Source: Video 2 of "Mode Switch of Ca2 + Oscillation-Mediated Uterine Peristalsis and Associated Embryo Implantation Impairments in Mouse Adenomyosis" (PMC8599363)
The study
The authors cut mouse uteri across the long axis into living slices 250 µm thick, keep them perfused at about 33 °C, and image muscle movement and calcium signals in normal uteri and in a mouse model of adenomyosis (endometrial tissue within the uterine muscle).

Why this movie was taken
It is part of the basic description of the slice preparation. The slice is from an acta2-R-CaMP1.07 mouse, in which a red genetically encoded calcium reporter (brighter when calcium rises) is expressed only in smooth muscle cells. No adenomyosis treatment or added drug is mentioned. It is a single panel of raw wide-field fluorescence in greyscale, taken with a 4x objective. The printed clock runs from 00:00 to 01:34, apparently min:s, about 1 s per frame; the paper states 3 Hz recording, so frames may have been skipped. Scale bar 500 µm.

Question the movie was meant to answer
What do the smooth muscle calcium signal and the size and shape of the slice do over time, and are they related?

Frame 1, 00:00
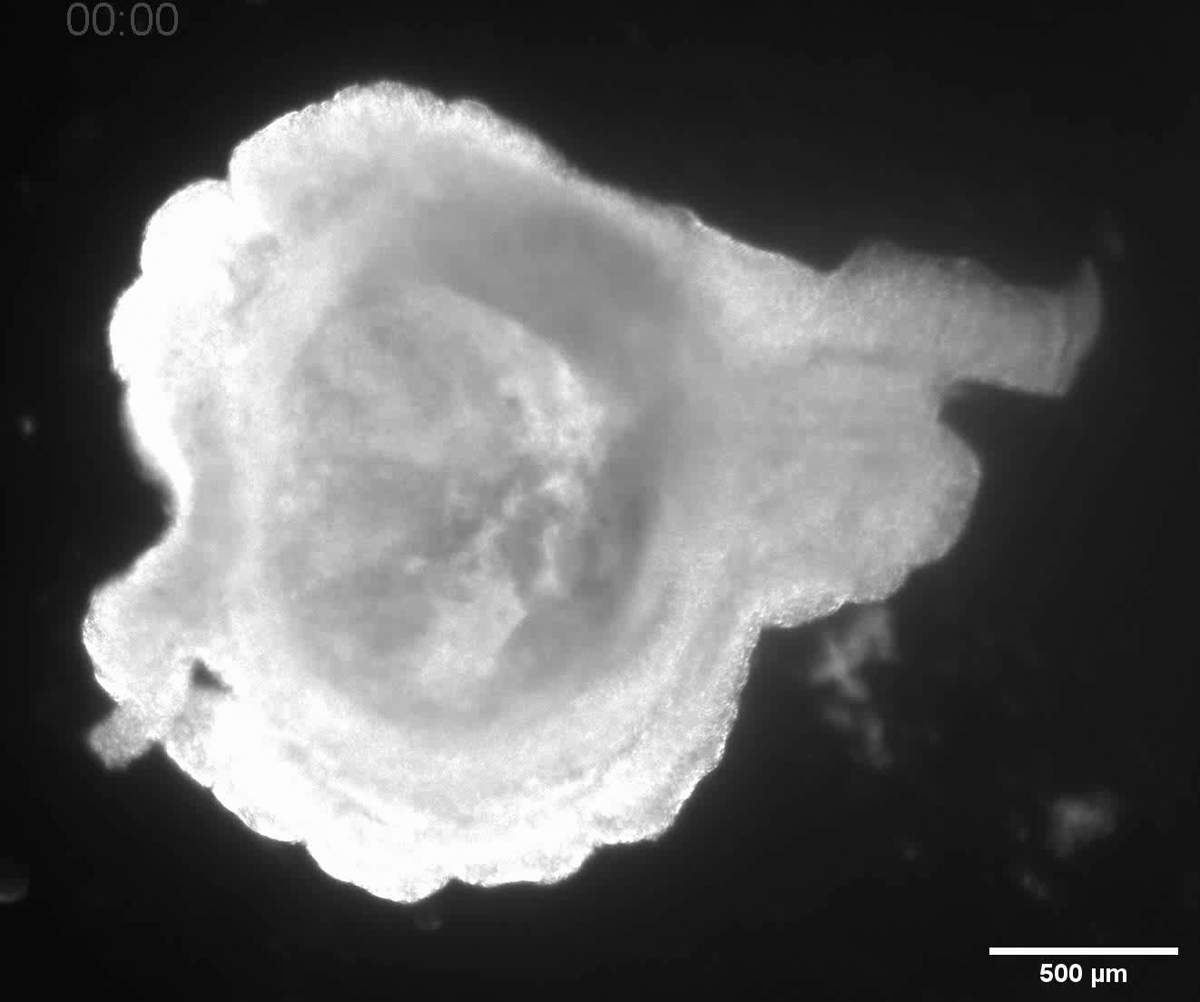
This living cross-section of mouse uterus keeps its concentric tissues together. Endometrium fills the core, circular smooth muscle rings it, and longitudinal muscle bundles, cut end-on, probably form the scalloped rim. The broad extension on one side is probably mesometrium, the attachment that carries vessels and its own smooth muscle.

In uterine muscle generally, action potentials open L-type calcium channels, and calcium binds calmodulin and activates myosin light-chain kinase, so myosin pulls on actin. Gap junctions pass excitation between cells, letting whole bundles contract together. Circular muscle narrows the ring; longitudinal muscle shortens mainly through the slice's thickness, so its shortening may show poorly in this plane. R-CaMP reports calcium only in smooth muscle, and the movie tests whether its rises accompany changes in slice shape without added drug.

At the start, the muscle coat gives the strongest signal, near saturation in the outer bundles opposite the mesometrium and along the lower rim, while the endometrial core is dimmer; its glow is probably autofluorescence or out-of-focus light. The bright bundles may already be high in calcium, or may simply hold more reporter or thicker muscle. The lobed outline likewise could be resting anatomy or active tone; one frame cannot separate these.

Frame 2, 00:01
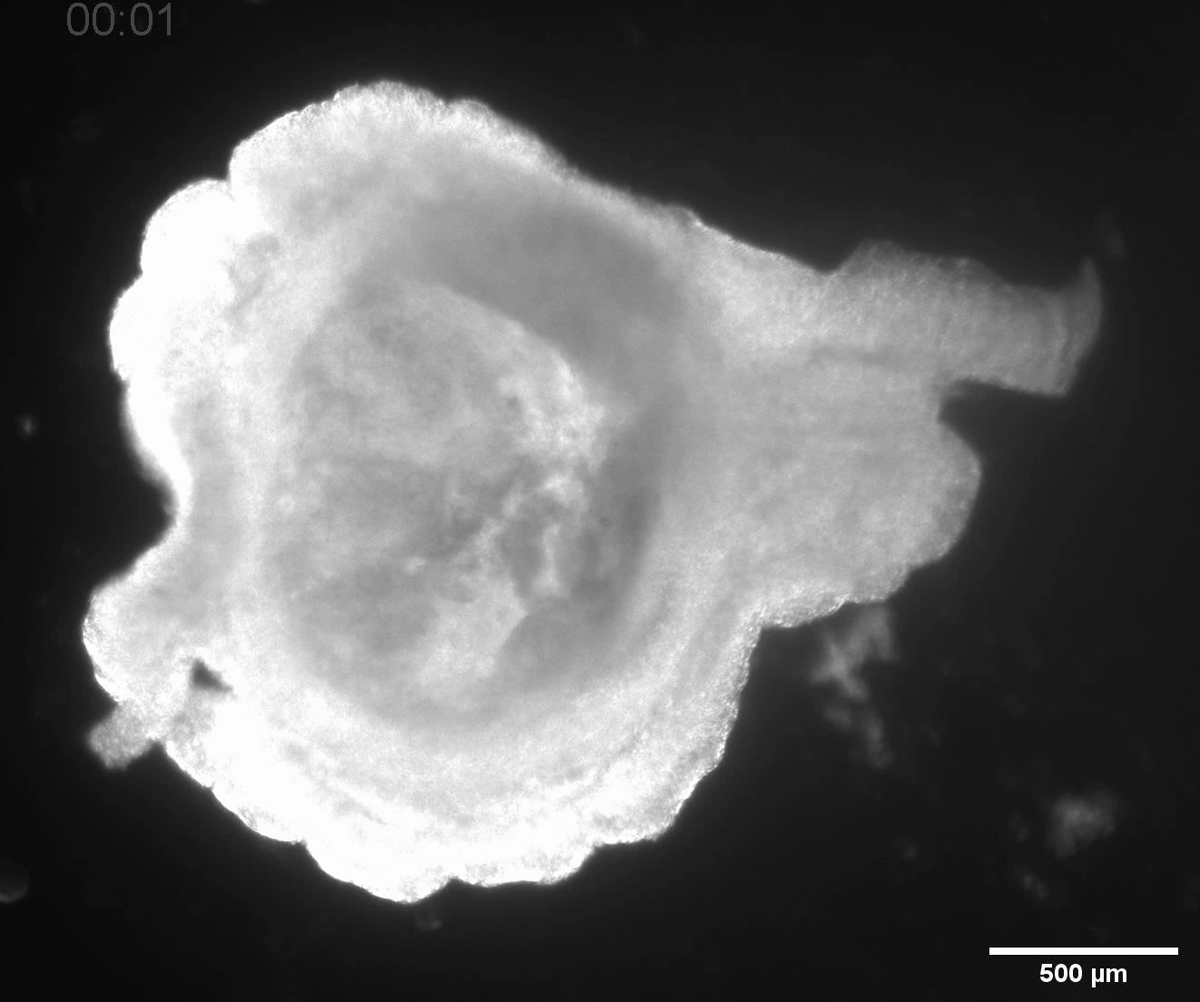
The uterine muscle holds steady over this second: the coat, the endometrial core and the presumed mesometrium keep the same outline, and the R-CaMP signal neither rises nor spreads in any bundle, including the mesometrial side. The slice is therefore in a plateau, either resting between contractions or holding a constant tone, and the two frames cannot tell which.

One second is short for this tissue. In uterine muscle generally, calcium can rise within about a second of a burst of action potentials, but force and shortening build over several seconds because myosin phosphorylation and cross-bridge cycling are slow. A burst starting now would probably show first as brightening, best seen in the unsaturated inner muscle and mesometrial side, since the near-saturated outer bundles could hide a further rise. The unchanged shape gives a baseline for judging later movement.

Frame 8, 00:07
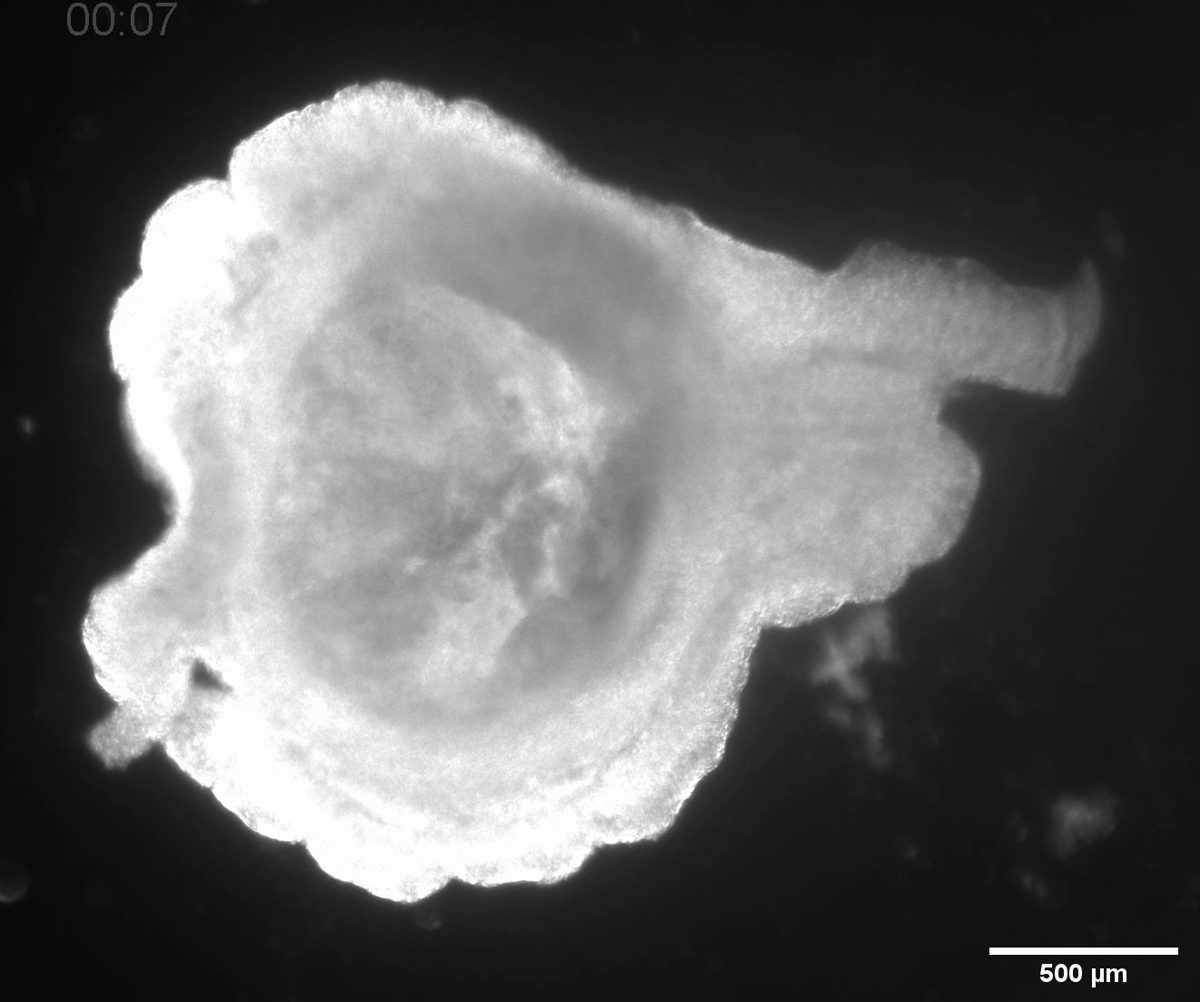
The uterine muscle stays in its plateau for another six seconds. Neither the circular coat nor the scalloped outer bundles shorten visibly, and the R-CaMP signal shows no sustained rise, fall or travelling wave in the muscle or the mesometrial side. The endometrial core and the notch in the wall opposite the mesometrium also keep their shape, so the wall is not visibly squeezing the core.

This wait tells us more than the first second did. A strong burst of calcium entry just before the movie began should probably have started to deform the slice by now, given the usual delay of a few seconds. Calcium entry and removal are therefore probably near balance, either at rest between bursts or during steady tone. Small calcium changes could still be hidden in the near-saturated outer bundles. A later relaxation to a larger, dimmer slice would favour tone; new brightening followed by narrowing would favour rest.

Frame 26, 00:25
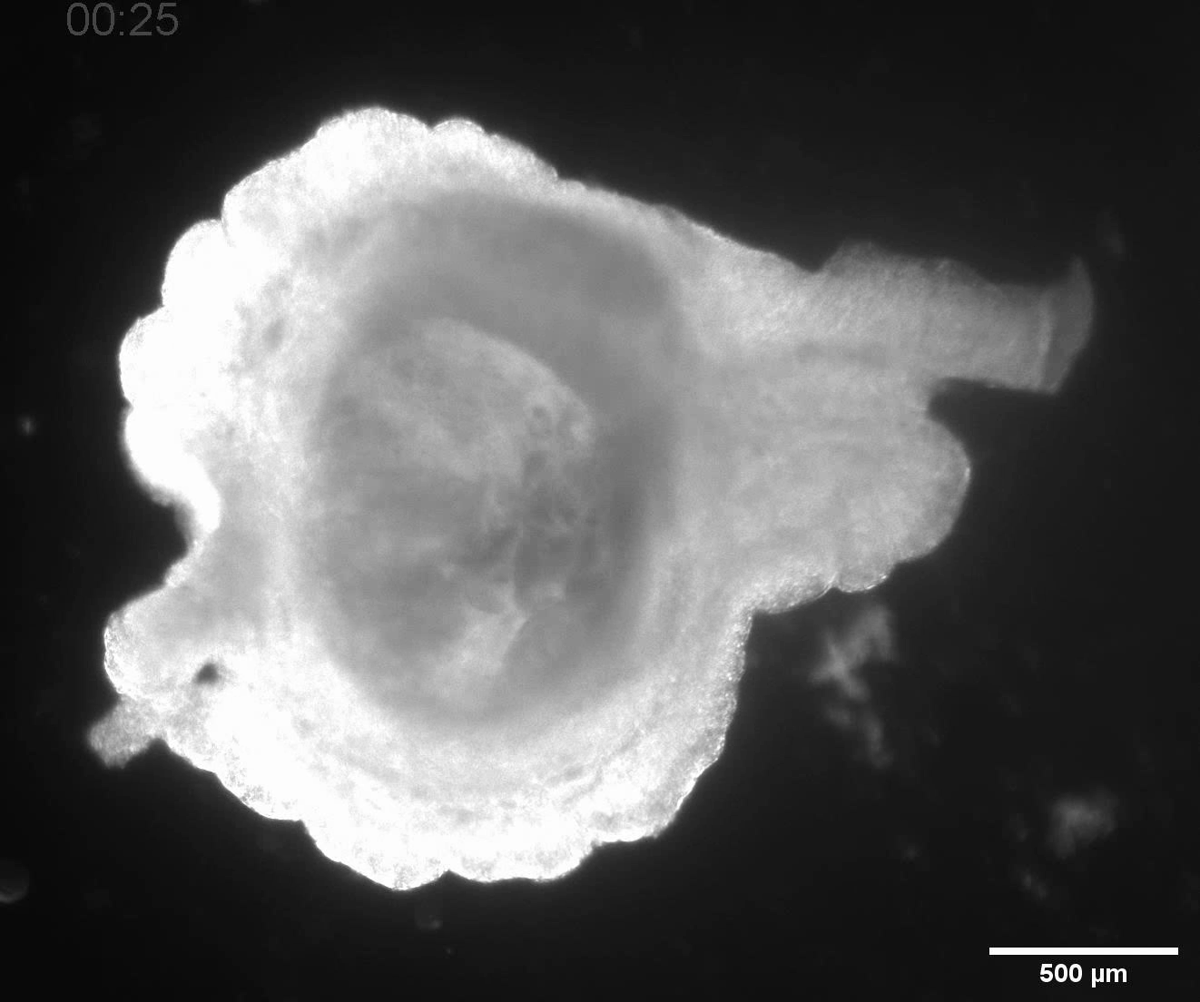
The uterine muscle leaves its plateau and contracts on its own, with no added drug mentioned. Coat and outline hold steady until 00:21. At 00:22 the wall on both sides of the notch starts to draw inward; about two seconds later, at 00:24, the upper muscle nearer the mesometrium and the mesometrial side follow. By 00:25 the wall above the notch has moved in about 80 µm and the wall below it 40 to 70 µm, the outer lobes bunch up, and the endometrial core has lost about an eighth of its area, as expected if circular muscle is shortening. The bottom rim shifts only about 15 µm, and the presumed mesometrium is drawn in by some 40 to 50 µm.

R-CaMP rises most readably in the unsaturated upper muscle, by about 4 to 5% between 00:23 and 00:25, together with that muscle's own inward movement. Probably a burst of action potentials opened L-type channels on the side opposite the mesometrium and gap junctions carried it around the coat, though pulling by the first bundles could also delay the far side. This favours rest between bursts for the earlier plateau. Calcium in the bundles that move first is hidden by saturation, and thickening muscle could add to the brightening, so calcium's share remains uncertain.

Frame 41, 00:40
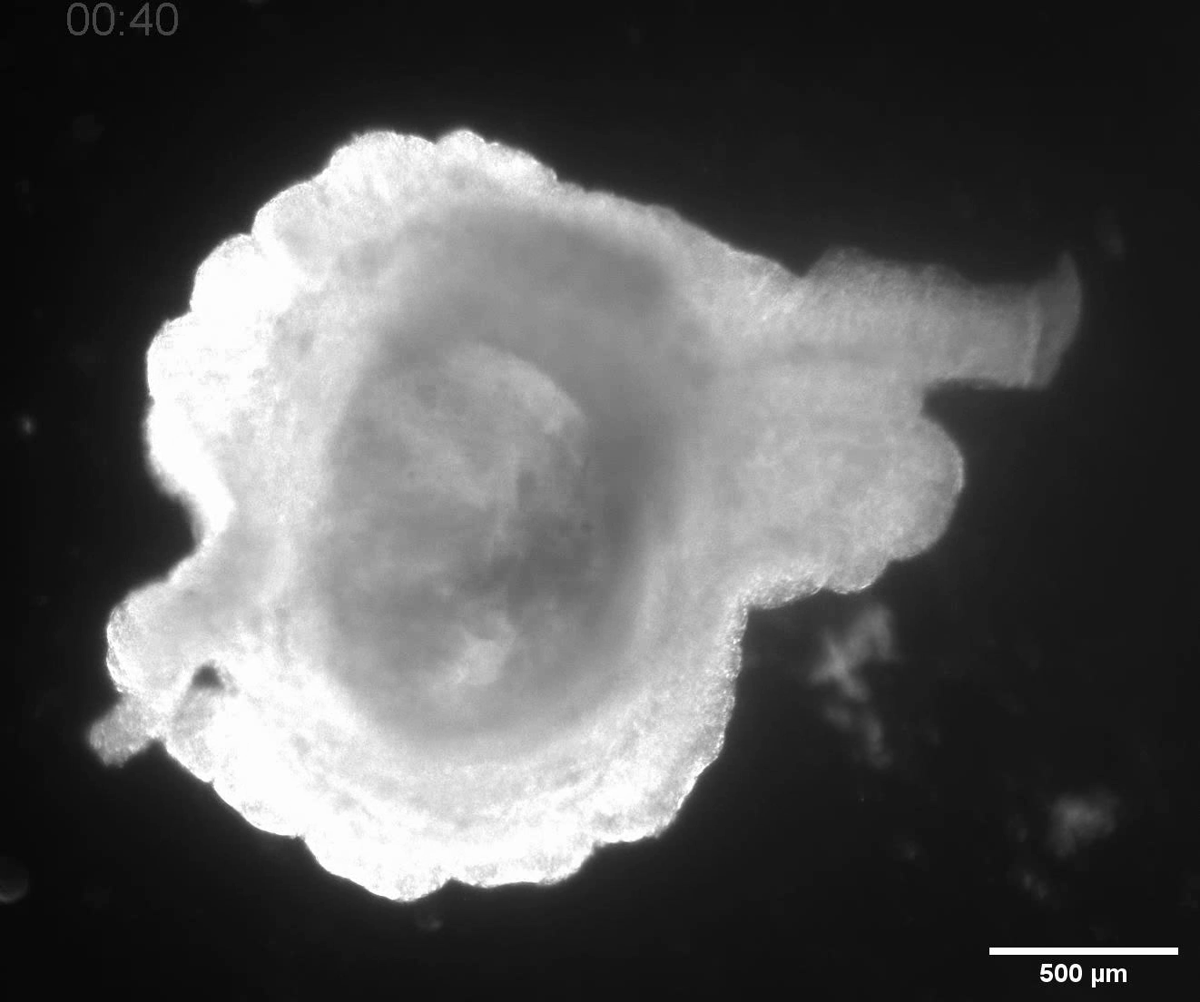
The uterine muscle now contracts rhythmically rather than in a single event. The first contraction peaks at 00:26 to 00:27 and partly releases at 00:28; a deeper one peaks at 00:32, and the next at 00:37, before the wall above the notch eases out at 00:39 and starts in again at 00:40. One cycle takes about five seconds. At 00:34 and 00:39 the wall still stands about 120 to 125 µm inside its resting position, tighter than at 00:25, so twitches ride on residual tone, probably because new bursts arrive before myosin is fully dephosphorylated. The lower wall near the notch moves much less and nearly lets go each time, so shortening, or freedom to move, is uneven.

In the unsaturated upper muscle, R-CaMP peaks about 6 to 7% above rest at 00:29, 00:35 and 00:40, as narrowing begins, and falls below 3% at 00:38 while the wall is still tight. Calcium thus leads shape by one to three seconds, probably as pumps and exchangers clear it before cross-bridges release. Because the signal falls in muscle that is still bunched, thickening alone does not explain it. It never returns to its resting level between twitches, which fits the tone. The inner wall and the reporter-free endometrial core instead dim at each narrowing, probably an optical effect of squeezing, so they cannot be read as calcium.

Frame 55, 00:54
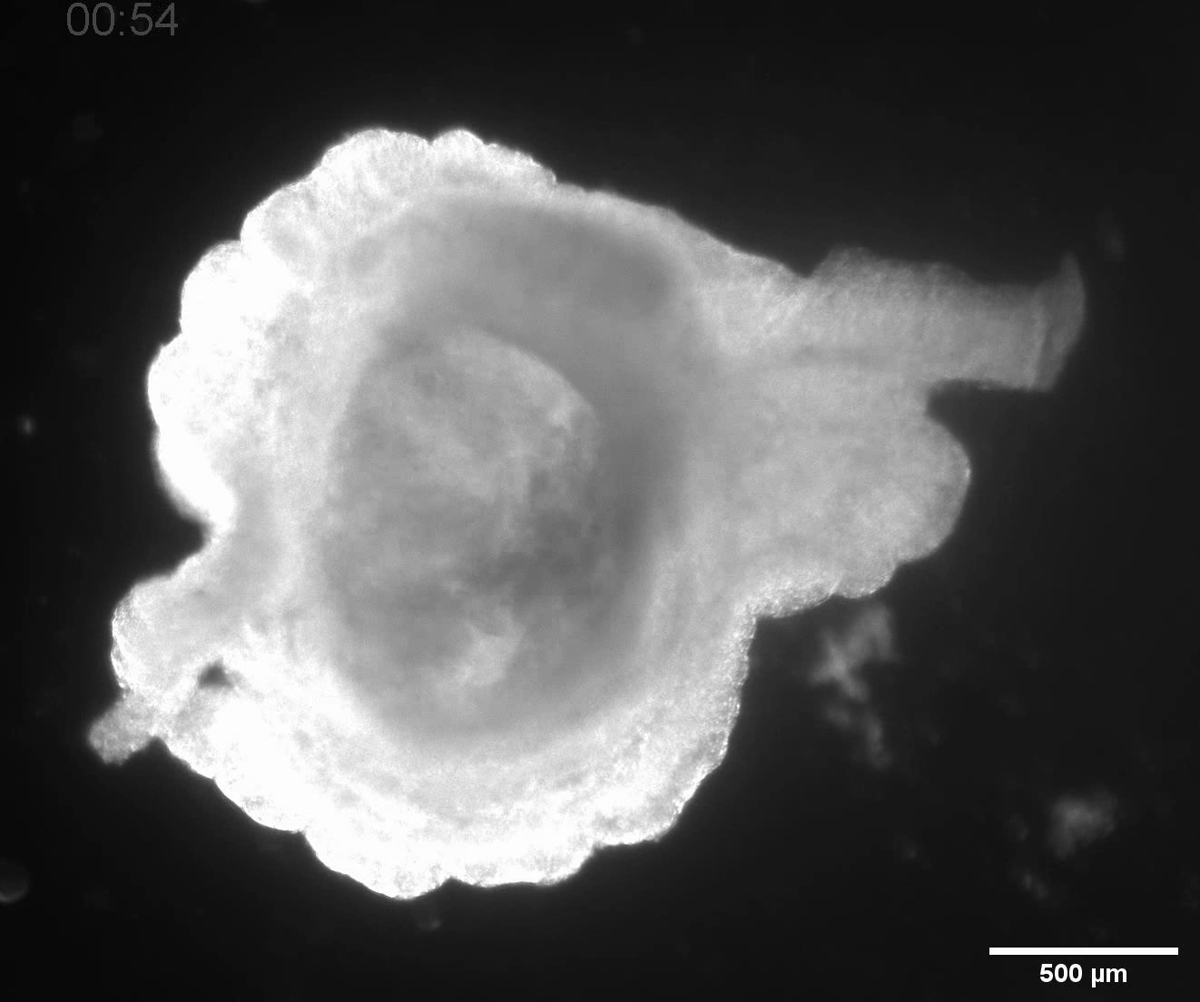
The uterine muscle keeps a repeating rhythm of calcium rise and contraction. The wall above the notch is tightest at 00:41 to 00:42, 00:47 and 00:52, each time about 175 µm inside its resting position, and eases to about 130 µm near 00:44 and 00:49; by 00:54 it is opening again. The five-second cycle and the depth of shortening do not fade or build into one lasting contraction. The notch and the squeezed endometrial core persist, so residual tone probably continues; the slightly wider slice now than at 00:40 mainly reflects cycle phase.

In the unsaturated upper muscle R-CaMP peaks at 00:45 and 00:50, as narrowing begins, and is near its lowest at 00:47 and 00:52, when the wall is tightest. These further cycles support calcium leading shape by about two seconds, though one-second sampling leaves the delay approximate. The signal peaks do shrink, from about 6% above rest at 00:40 and 00:45 to about 5% at 00:50, although the twitches stay as deep; fewer cells may be firing, or the myosin may need less calcium once partly phosphorylated.

The upper wall brightens with no resolved wave, so gap junctions probably keep it synchronized. Recurrent action potentials could set the pace, with pumps and channel recovery allowing each new burst; cyclic calcium release from internal stores could also contribute, and these frames cannot separate them.

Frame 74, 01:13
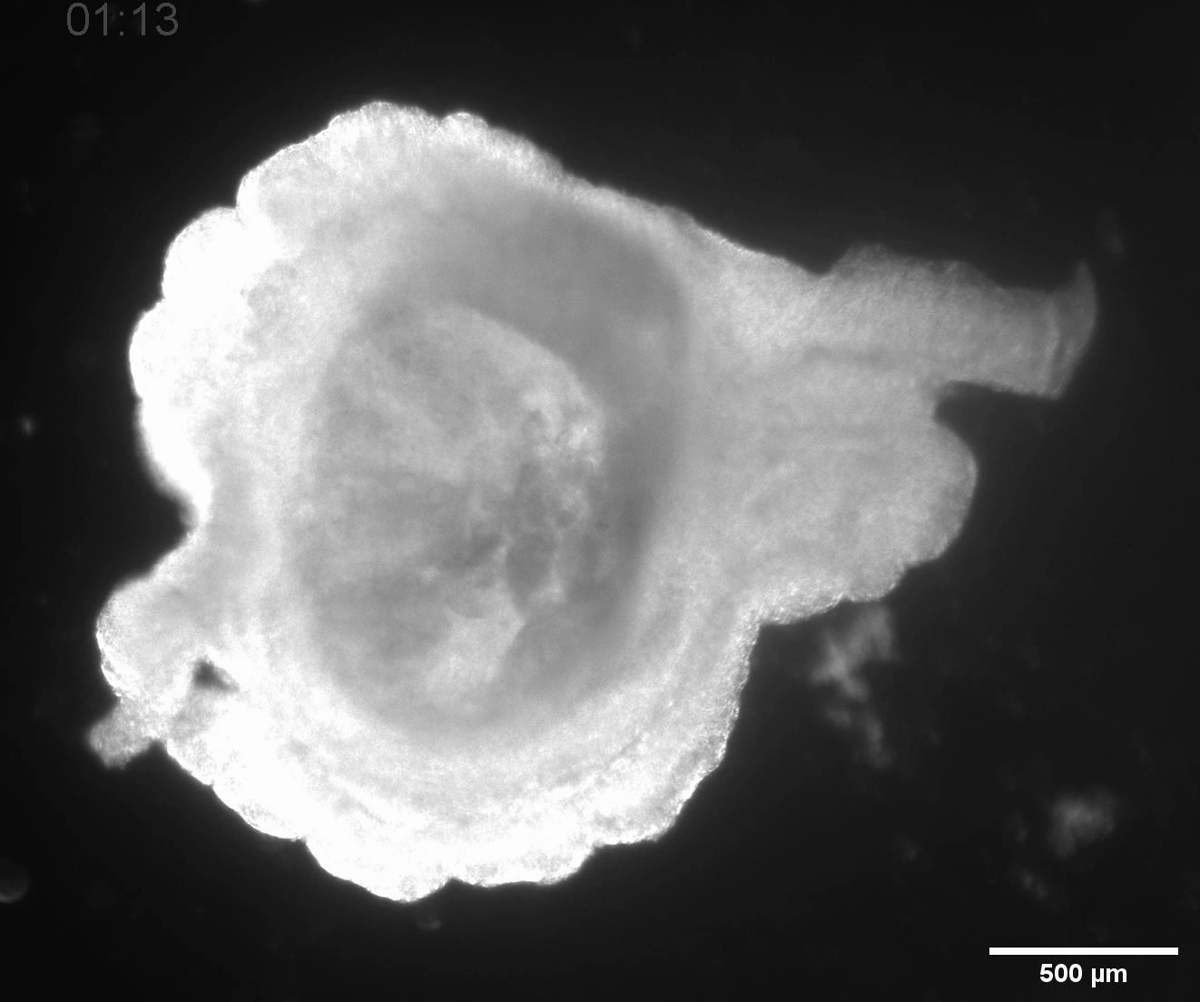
The uterine muscle gives one last twitch, then drops out of its rhythm and relaxes. The wall above the notch eases to about 120 µm inside its resting position at 00:55 to 00:56, draws in to about 170 µm at 00:57 to 00:58, and then releases in two phases: to about 105 µm by 01:02, then as a slow creep to about 65 µm at 01:13. No new twitch occurs after 00:58, longer than two cycles. The lobes are less bunched, the notch is shallower and the endometrial core is broader, while the lower rim is already back within about 5 µm of rest. The contractions thus came as a finite series.

R-CaMP in the unsaturated upper muscle makes a last, smaller rise of about 4% at 00:57 and is back at its resting level by 01:00 to 01:02, while the wall is still more than 100 µm in. Calcium therefore falls first and shape follows, as expected if calcium drives contraction. Bursts have probably stopped as potassium channels repolarize the cells; in non-pregnant mouse uterus, voltage-gated potassium channels restrain spontaneous contractions (PMC2186335). Myosin phosphatase can then dephosphorylate myosin while elastic tissue recoils. The slow creep without raised calcium suggests that the last cross-bridges detach slowly or that the tissue is viscoelastic. Saturation leaves the outer bundles unreadable, and the remaining notch is probably partly anatomy.

